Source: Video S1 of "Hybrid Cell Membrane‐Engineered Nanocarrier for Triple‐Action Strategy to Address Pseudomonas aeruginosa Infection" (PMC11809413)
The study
The authors build a nanocarrier, TTob@NPM (DNA tetrahedra loaded with the antibiotic tobramycin, wrapped in a hybrid neutrophil-platelet membrane, about 0.3 µm across), and test it against P. aeruginosa in vitro and in mouse lungs.

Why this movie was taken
It belongs to an in vitro chemotaxis assay in a µ-Slide chamber. Nanocarriers sit in the central seeding area; the lower well holds overnight cultured planktonic P. aeruginosa (PAO1, OD600 > 0.4), the upper well bacteria-free PBS. So the objects filmed are particles, not cells. Single panel, confocal microscope, one image every 15 s; the printed clock runs from 0 to 1785 s. Purple circles are tracking marks on nanocarriers; coloured lines are selected representative trajectories, stated to be longer than 150 µm. The meaning of individual line colours, the green circle in the first frame and the grey speckle is not explained. Scale bar 10 µm.

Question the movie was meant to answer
How do the nanocarriers move when bacteria are present on one side of the chamber, and does their movement have any preferred direction?

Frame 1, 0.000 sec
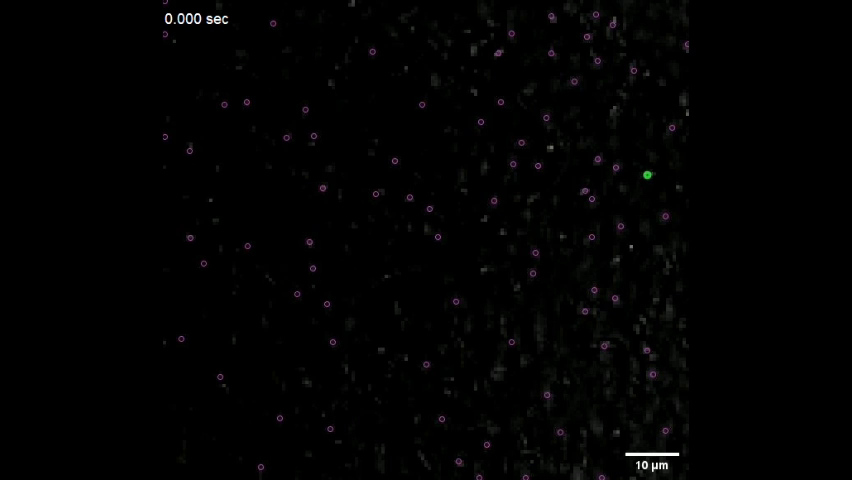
The system is a suspension of membrane-wrapped nanocarriers between a well of *P. aeruginosa* and a bacteria-free PBS well. Each carrier has a core of DNA tetrahedra holding tobramycin inside a neutrophil-platelet membrane. The coat may keep receptors and adhesion proteins that recognise bacteria or their products, but a particle has no cytoskeleton or motor with which to crawl. In water, a 0.3 µm sphere should wander by Brownian motion at roughly 1.5 µm²/s, about 10 µm between images taken 15 s apart. Bacterial products diffusing from the well probably form a gradient, though nothing here reports it. The test is whether carriers drift toward the bacteria beyond this random wandering. A bias could come from solute gradients pushing particles (diffusiophoresis) or from bulk flow; surface binding would instead hold particles in place.

At time zero, several dozen marked carriers lie scattered and mostly well separated, with no obvious aggregation. They are denser on one lateral side, probably from uneven seeding, and show no clear crowding toward the lower side, where the bacterial well presumably lies. No bacteria are identifiable, and the grey speckle could be untracked or out-of-focus particles. With no trajectories drawn yet, this is the starting distribution and says nothing about direction.

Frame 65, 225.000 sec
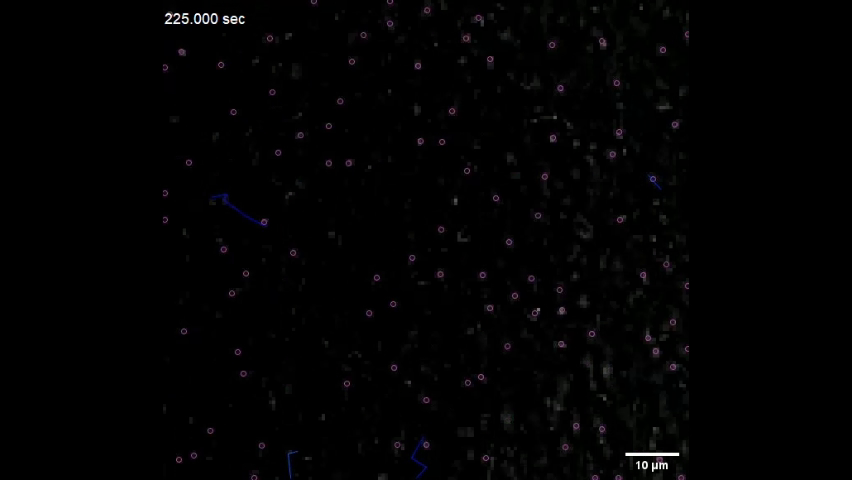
The carriers are exchanging positions irregularly, as passive 0.3 µm particles in liquid should. Marked positions are reshuffled from image to image and rise from about 77 to 96, yet the population neither aggregates nor gathers toward the lower side: by 225 s it is split about 46 upper to 50 lower.

Four trajectories have appeared, and all have already stopped. One adds only about 3 µm of downward, sideways displacement by 30 s; another doubles back, then runs about 8 µm obliquely downward by 105 s. A third zigzags down to the lower limit of the field at 120 s, and a fourth turns sharply downward and reaches that limit at 195 s; neither is marked afterwards, so both probably left the field. All four have a net component toward the presumed bacterial well, a first hint of bias, but they are few and selected. Their steps are no larger than diffusion allows, so a weak drift from solute gradients or bulk flow could be hidden within it.

The first two end inside the field, perhaps through loss of focus or tracking rather than binding. With nearest neighbours typically only 5–6 µm apart, less than the expected diffusive step, carrier identities could also be swapped between images.

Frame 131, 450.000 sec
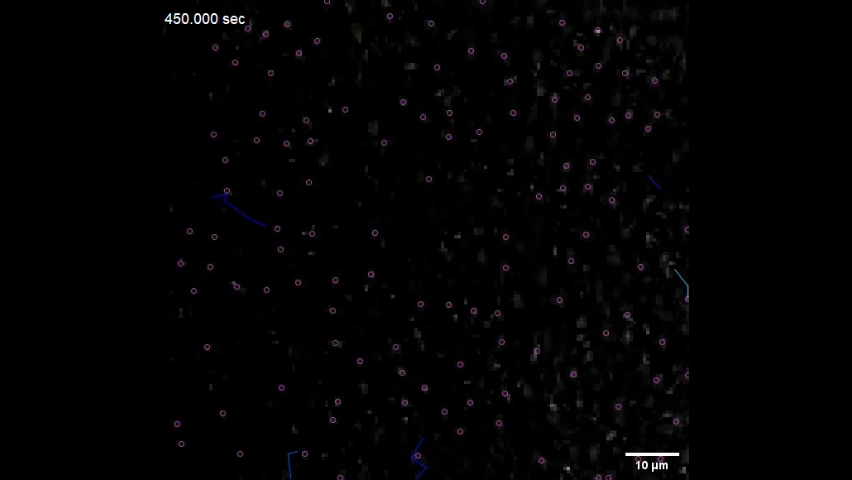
The carriers are still being shuffled as a dispersed suspension, and the population does not collect toward the presumed bacterial side: at 450 s marked carriers are about as numerous in the upper half of the field as in the lower. More are marked overall than at 225 s, a change small enough to come from particles crossing the focal plane. No clusters form.

One carrier gains a trajectory after 405 s, moving about 4 µm obliquely downward, then about 2.5 µm straight down. It fits the downward pattern, but both steps are well within Brownian range, and the straight leg runs along the field border, where detected positions could be clipped. The four earlier paths gain nothing, so these are short stretches of tracking rather than sustained runs; carriers now near the old lines are probably passers-by.

Five downward paths keep a weak drift possible, whether from solutes or flow, but selection prevents a firm conclusion. Their drawn lengths, around 3 to 12 µm on this scale bar, also do not match the stated 150 µm.

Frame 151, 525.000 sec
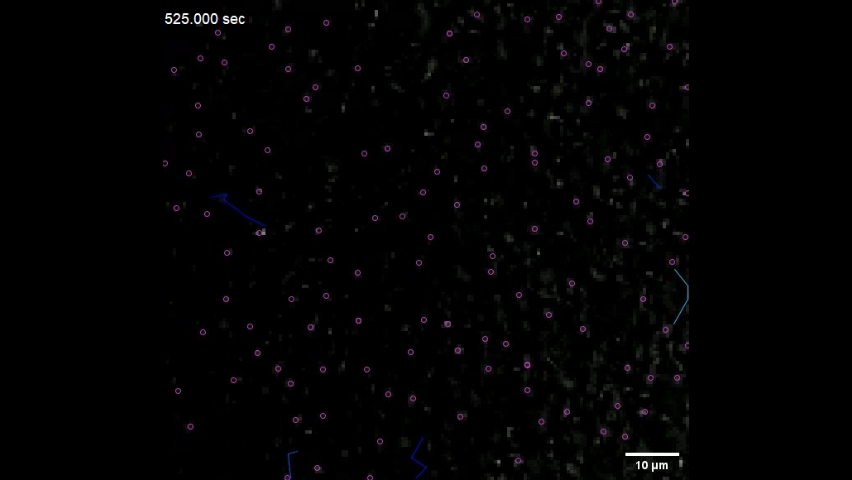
The carriers are still wandering as a dispersed suspension. The tracked carrier at the field border was marked at the same place at 435 and 450 s, then by 465 s took one more step, about 5 µm down and back into the field. Its lateral movements now cancel, leaving roughly 10 µm of almost purely downward displacement over about 60 s, toward the presumed bacterial well. Its path then stops growing, and the other four gain nothing.

Three downward steps look directional, but Brownian motion alone would typically move such a particle about 13 µm along one axis in that time, and this track was selected. The complete pause is not what a freely diffusing carrier would do; it fits a position clipped at the field limit or a brief hold on the surface. The path therefore keeps a solute- or flow-driven drift possible without showing attraction to bacteria.

The carriers remain spread from top to bottom, without aggregates or a lower-side crowd. This is weaker evidence against drift than my earlier notes may suggest: in a field only about 90 µm tall, steady drift could bring carriers in from above as others leave below, with no local build-up.

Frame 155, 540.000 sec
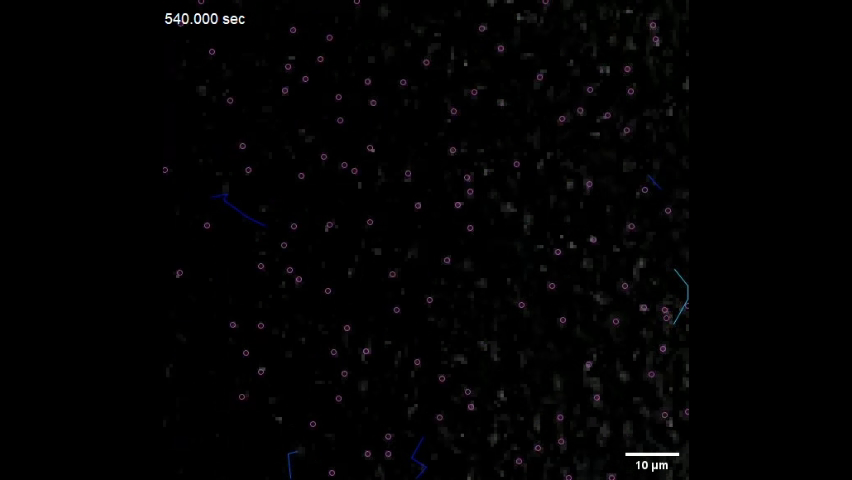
The carriers keep mixing by rapid passive motion, and this single 15 s step shows no collective shift toward the presumed bacterial well. Marked carriers number a little over a hundred in both images and stay about evenly split between the upper and lower halves. None of the five drawn paths lengthens.

A pair about 1.7 µm apart at 525 s is gone from its place, and another close pair now lies by the border path. These look more like chance encounters than aggregation, though single images cannot exclude brief contact. Fewer carriers occupy the sparse lateral margin, probably a counting fluctuation, and in any case not a change along the axis between the wells.

Many carriers have a neighbour within about 5 µm, well below the expected diffusive step. A track that simply links nearby detections could therefore switch between carriers at almost every image, which limits what any single path can say about direction.

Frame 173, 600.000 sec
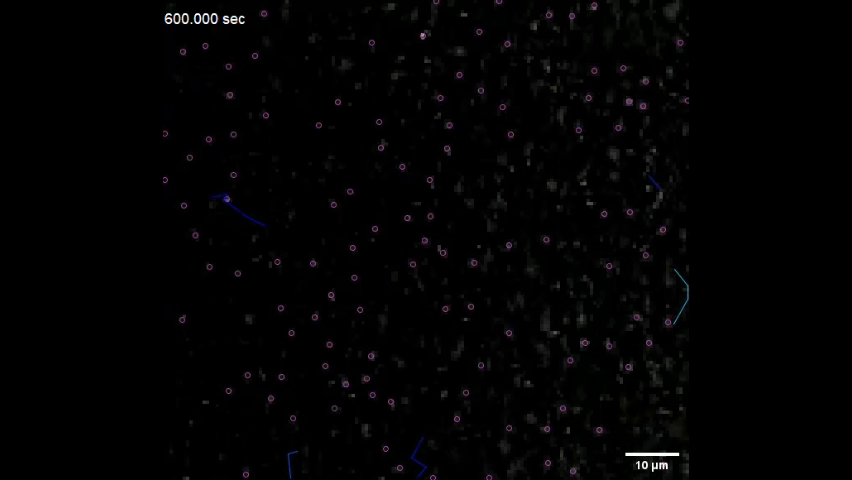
Roughly the same number of carriers is marked at both ends of this minute, about 110, still split evenly between upper and lower halves, so the dispersed suspension shows no net gathering toward the presumed bacterial side. The sparse lateral margin has refilled, from about 10 carriers to 17, which supports reading its earlier dip as a counting fluctuation. The close pair beside the border path had separated by 555 s, as expected for a chance encounter rather than aggregation.

None of the five drawn paths lengthens. Carriers now lying on the bend of one path and near the end of another are probably passers-by.

Diffusion in depth probably explains the short tracks: over 15 s a carrier should typically move about 7 µm vertically, likely out of a thin confocal section. Much of the reshuffling may therefore be replacement by other carriers, which leaves weak drift neither shown nor excluded.

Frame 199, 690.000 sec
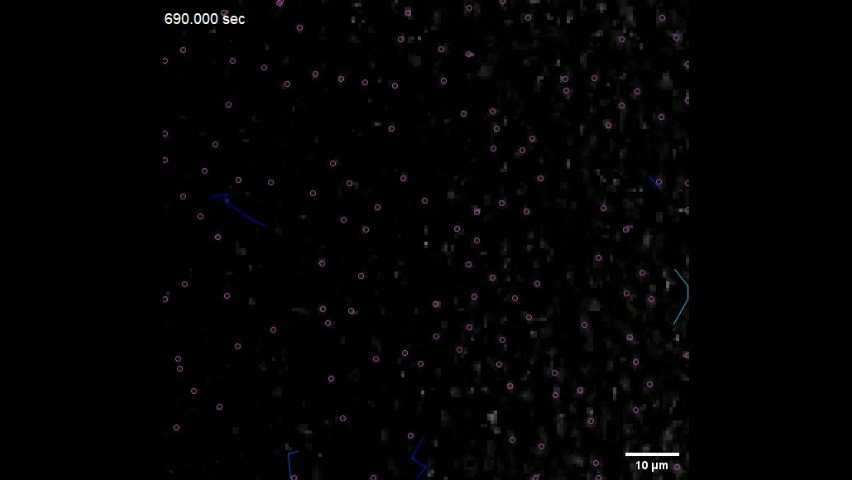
The carriers keep exchanging positions as a dispersed suspension, with no sign over these 90 s of gathering toward the presumed bacterial well. About 120 are marked now against roughly 110 before; the upper half holds slightly more than the lower, the opposite of accumulation but within counting noise. Around 645 s a loose patch of carriers formed below the middle of the field and had thinned by 660 s, which fits density fluctuation among diffusing particles better than aggregation.

No drawn path lengthens, so direction still rests on five short, early tracks. Several detections now sit exactly on the side and bottom limits of the field, which strengthens my suspicion that the straight leg of the border path was clipped rather than directed movement.

A marked carrier lay within about 1 µm of one path's bend at 600, 660 and 675 s. I called such carriers passers-by; a particle loosely held on the chamber surface is possible, though chance recurrence remains plausible.

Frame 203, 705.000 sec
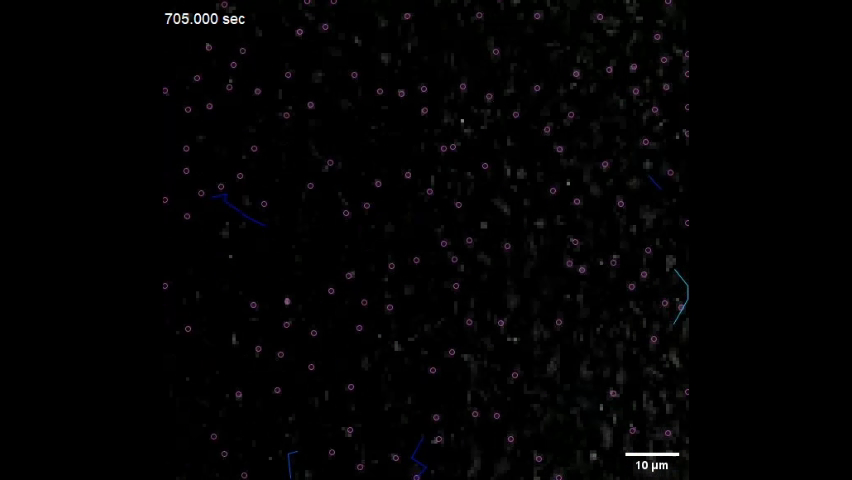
The carriers keep being exchanged by rapid passive motion, and this 15 s step moves no net population toward the presumed bacterial well. About 133 carriers are marked against roughly 124 before, now about 74 in the upper half and 59 in the lower. On the denser side, the lower corner thins from about 18 to 10 while the upper corner gains several. That is opposite to accumulation near bacteria, but within the counting scatter of independently diffusing particles.

No path lengthens. The carrier now lying on the border path is therefore probably another passer-by.

No marked carrier lies within 1 µm of any path's bend at 690 or 705 s. This weakens my suggestion of a particle loosely held on the chamber surface, although a missed detection is possible.

One marked carrier gives an unusually strong signal, perhaps a well-focused particle or a small cluster; one image cannot distinguish these.

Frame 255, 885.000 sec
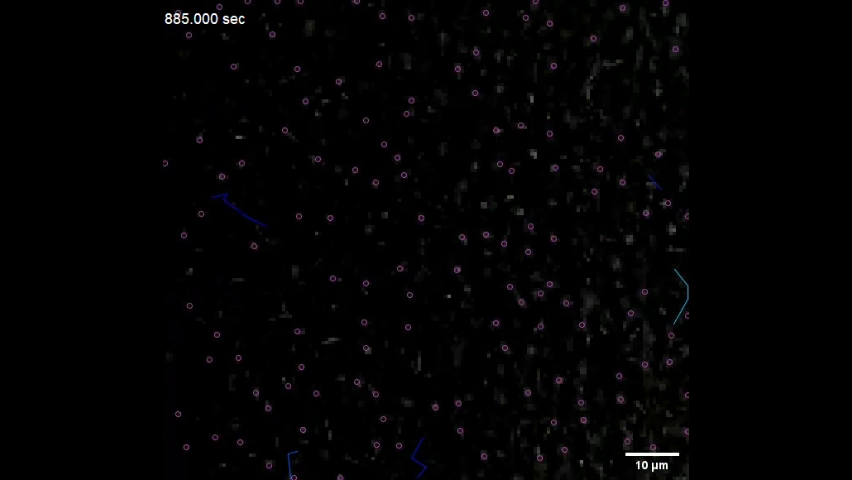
The carriers remain a freely mixing suspension, and these three minutes bring no resolvable movement toward the presumed bacterial well. About 130 are marked, close to the 133 at 705 s, now split roughly 64 upper to 66 lower. The earlier upper-half excess has therefore gone, as a counting fluctuation would; its loss is too small to count as attraction.

Close encounters do not build into lasting aggregates. A pair about 1.3 µm apart at 855 s is gone from its place by 885 s, and the strongly emitting carrier of 705 s has not persisted there. Others like it appear briefly elsewhere, probably when particles cross the focal plane, though small passing clusters remain possible.

None of the five paths lengthens, so evidence for direction has not grown. A small bacterial metabolite would typically diffuse only about 1 mm in 15 minutes, so any gradient may still be developing across the chamber; the movie does not report it.

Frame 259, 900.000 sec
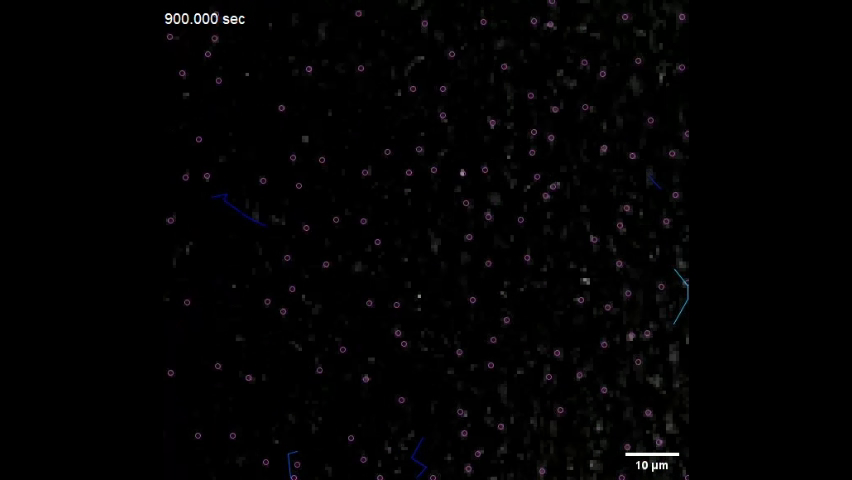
The carriers keep exchanging places by rapid passive motion, and this 15 s step brings no net movement toward the presumed bacterial well. About 124 are marked against roughly 130, now split about 68 upper to 56 lower, so the upper-half excess that had vanished by 885 s has returned. A balance that swings both ways without trend is what independently diffusing particles give; it argues against a growing lower-side crowd but still cannot exclude a weak, steady drift through the field.

Only about eight carriers have a marked one within 1 µm of their former place, roughly what chance overlap in such a dense field would give. One of these is marked at the same point on the lower border in both images, close to where an early path left the field. It may be loosely held on the surface, but edge clipping or replacement by another carrier is as likely.

None of the five paths lengthens, and no clusters form; a newly strong emitter is probably a carrier in good focus.

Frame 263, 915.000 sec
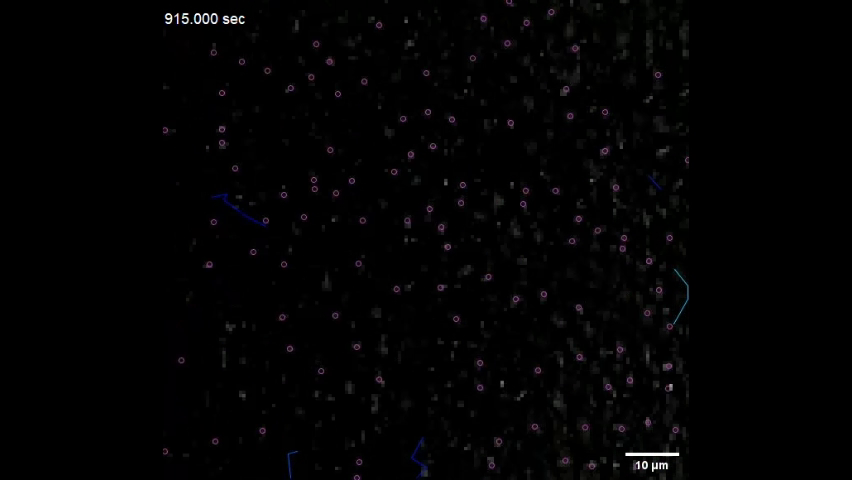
The carriers keep exchanging places by rapid passive motion, and the marked population falls without shifting toward the presumed bacterial well. About 107 are marked against roughly 124, and both halves lose in proportion, about 68 to 59 above and 56 to 48 below. That fits chance movement of particles through a thin optical section, or fewer passing the detection threshold, better than directed transport.

The clearest local change is in the upper part of the denser side, where marked carriers drop from about 12 to 4 while the region below gains almost none. The unmarked speckle there persists, so missed detections may contribute.

The lower-border carrier I thought might be held on the surface is gone, which weakens that idea. The strong emitter at 900 s has not persisted in place, and a new close pair about 1.6 µm apart is probably a chance encounter. No path lengthens; carriers near two path ends are likely passers-by.

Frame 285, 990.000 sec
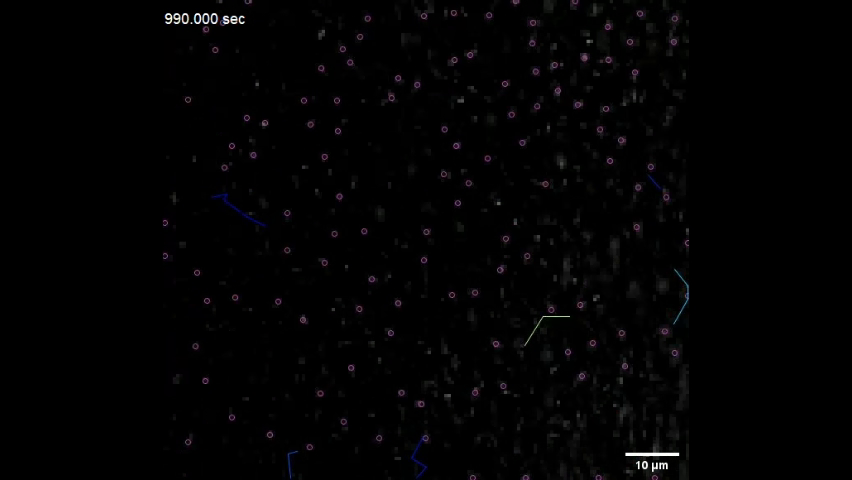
The carriers remain a freely mixing suspension; one newly tracked carrier drifts mainly sideways and only then downward. It moves about 5 µm sideways between 945 and 960 s, with almost no displacement toward the presumed bacterial well, then about 6.5 µm obliquely downward by 975 s. The track stops there. Its net 10 µm is within the roughly 13 µm that diffusion alone would typically give in 30 s, so this sixth path, again partly downward, adds little evidence for attraction.

Even that turn is uncertain: a second carrier lay about 3 µm away at 960 s, nearer to the 975 s endpoint than the tracked one, so the path may join two particles.

The population shows no lower-side build-up, with about 69 marked in the upper half and 47 in the lower. The upper region on the denser side that emptied at 915 s has refilled, as expected for a fluctuation or missed detections rather than lasting depletion.

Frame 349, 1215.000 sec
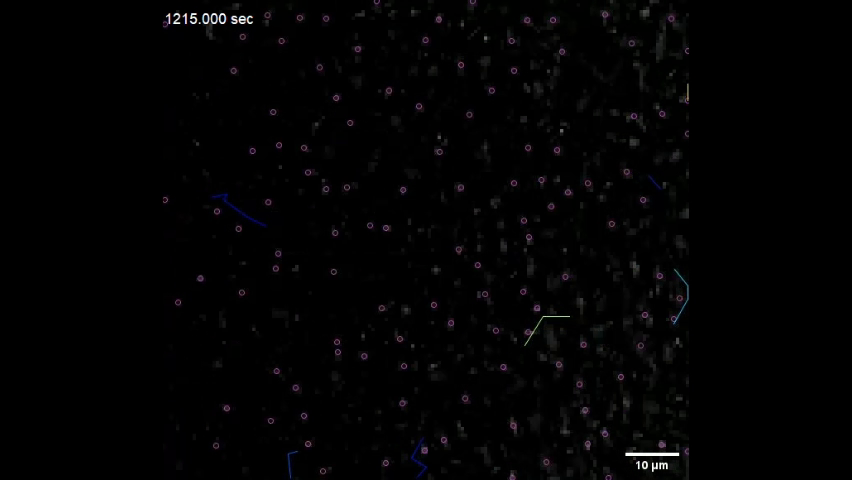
The carriers still do not gather toward the presumed bacterial well after almost four more minutes of possible exposure to bacterial products. About 116 are marked, as at 990 s, now split roughly 62 upper to 54 lower instead of 69 to 47, within the swings seen before.

Not everything in the chamber is moving. In the speckle averaged over successive minutes, several dozen spots about 2 µm wide keep the same place from the first ten minutes to the second, within about 1 µm. They are probably carriers or small clusters held on a surface and only intermittently marked, although debris or another fixed source is possible. Material that stays put for minutes is not being drawn toward the bacteria.

One carrier on the lateral border gains a seventh path between 1200 and 1215 s, ending about 3 µm lower. That single 15 s step is under half the roughly 7 µm diffusion would typically give along one axis, so no propulsion or attraction is needed. The line runs straight along the border, so its sideways motion was probably clipped, as I suspected for the earlier border path.

The six older paths gain nothing. All seven now have a downward component, but selection and possible bulk flow keep this from demonstrating chemotaxis.

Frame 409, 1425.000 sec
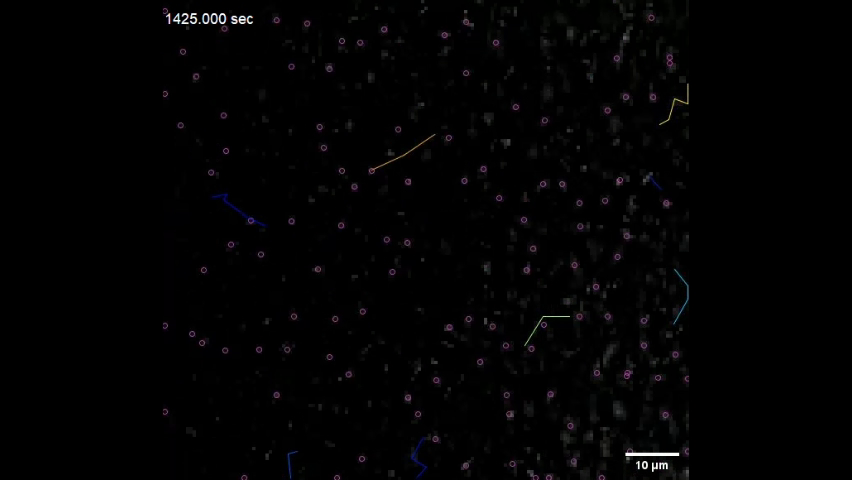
The carriers remain a freely mixing suspension, but two more of the tracked ones end nearer the presumed bacterial well. The border carrier moves back into the field by 1275 s, rising slightly before turning down. Its path totals about 7.5 µm down and 5 µm sideways, then stops growing. Its steps of about 1–4 µm are small for free diffusion; tracking that links only nearby detections could favour such steps, though a surface-slowed particle or small cluster could also move this way.

An eighth path appears after 1380 s, running about 12 µm sideways and 7 µm down. If this took two image intervals, its length matches ordinary diffusion, so its smooth course needs no propulsion.

Eight downward paths out of eight would be unlikely by chance if unselected, but these were chosen. The wider population does not settle it: about 113 carriers are marked, split roughly 53 upper to 60 lower, another swing within counting noise. Two very close pairs are visible, but one image cannot show binding.

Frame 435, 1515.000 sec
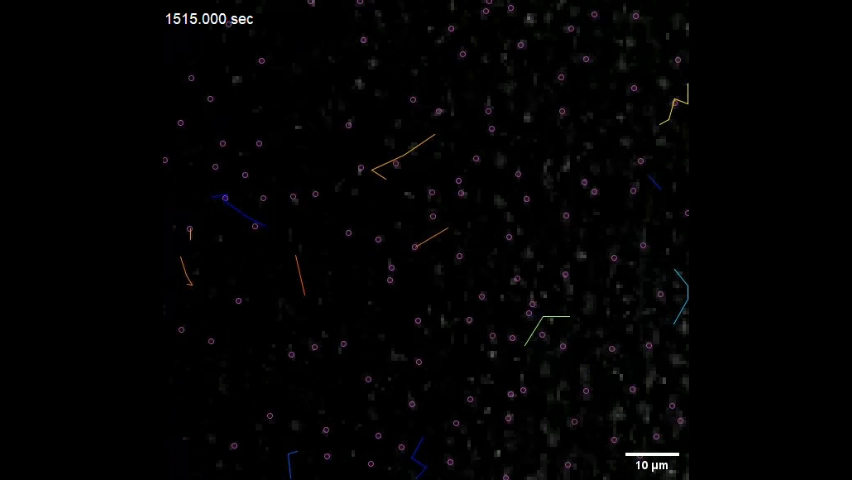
The carriers remain a freely mixing suspension, and one tracked carrier now moves away from the presumed bacterial well. Four paths appear after 1455 s: one runs about 7.5 µm down in a single step, another about 7 µm obliquely down, and a third about 5 µm net down with a slight rebound. The fourth rises about 2 µm between 1500 and 1515 s. My run of downward-only paths is therefore broken at eleven of twelve; that still leans downward, but in a selected set. The eighth path reverses sideways by 1440 s and stops, so its smooth course was not persistent motion. All these steps fit Brownian displacement.

The population shows no accumulation: about 109 are marked, roughly 57 upper and 52 lower.

A marked carrier lies within about 1 µm of an early path's bend at 1455, 1470, 1500 and 1515 s. This partly revives my idea of a particle loosely held on the chamber surface, although it is unmarked at 1485 s and replacement remains possible.

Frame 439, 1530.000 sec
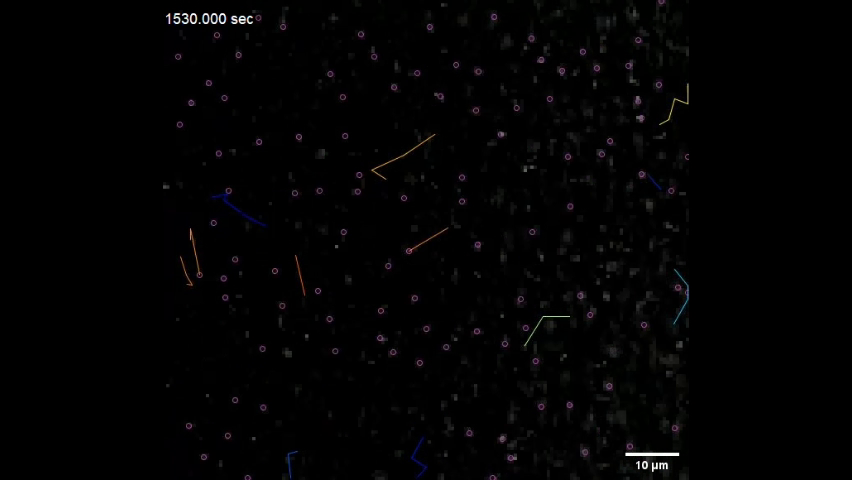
The path that had just risen now reverses toward the presumed bacterial well, running about 8.5 µm down and 2 µm sideways in one 15 s step. If it follows one carrier, such unequal steps are what Brownian kicks produce and need no steering. It may not follow one: over the movie so far, a marked carrier is no more likely to have a mark 2–8 µm away in the next image than in images one to four minutes later. Few carriers can therefore be recognised again after 15 s, probably because they diffuse out of focus or are detected only by chance. The path's net course is now downward, so all twelve drawn paths lean that way, but they may have been chosen for where they end. The obliquely moving one adds only about 1.3 µm, partly downward.

The population does not follow. About 103 carriers are marked, roughly 57 upper and 46 lower, and the lower corner of the denser side thins from about 22 to 14, probably by chance exchange or missed detections.

No carrier is marked at the early path's bend, but a held carrier detected only intermittently could be missed in one image.

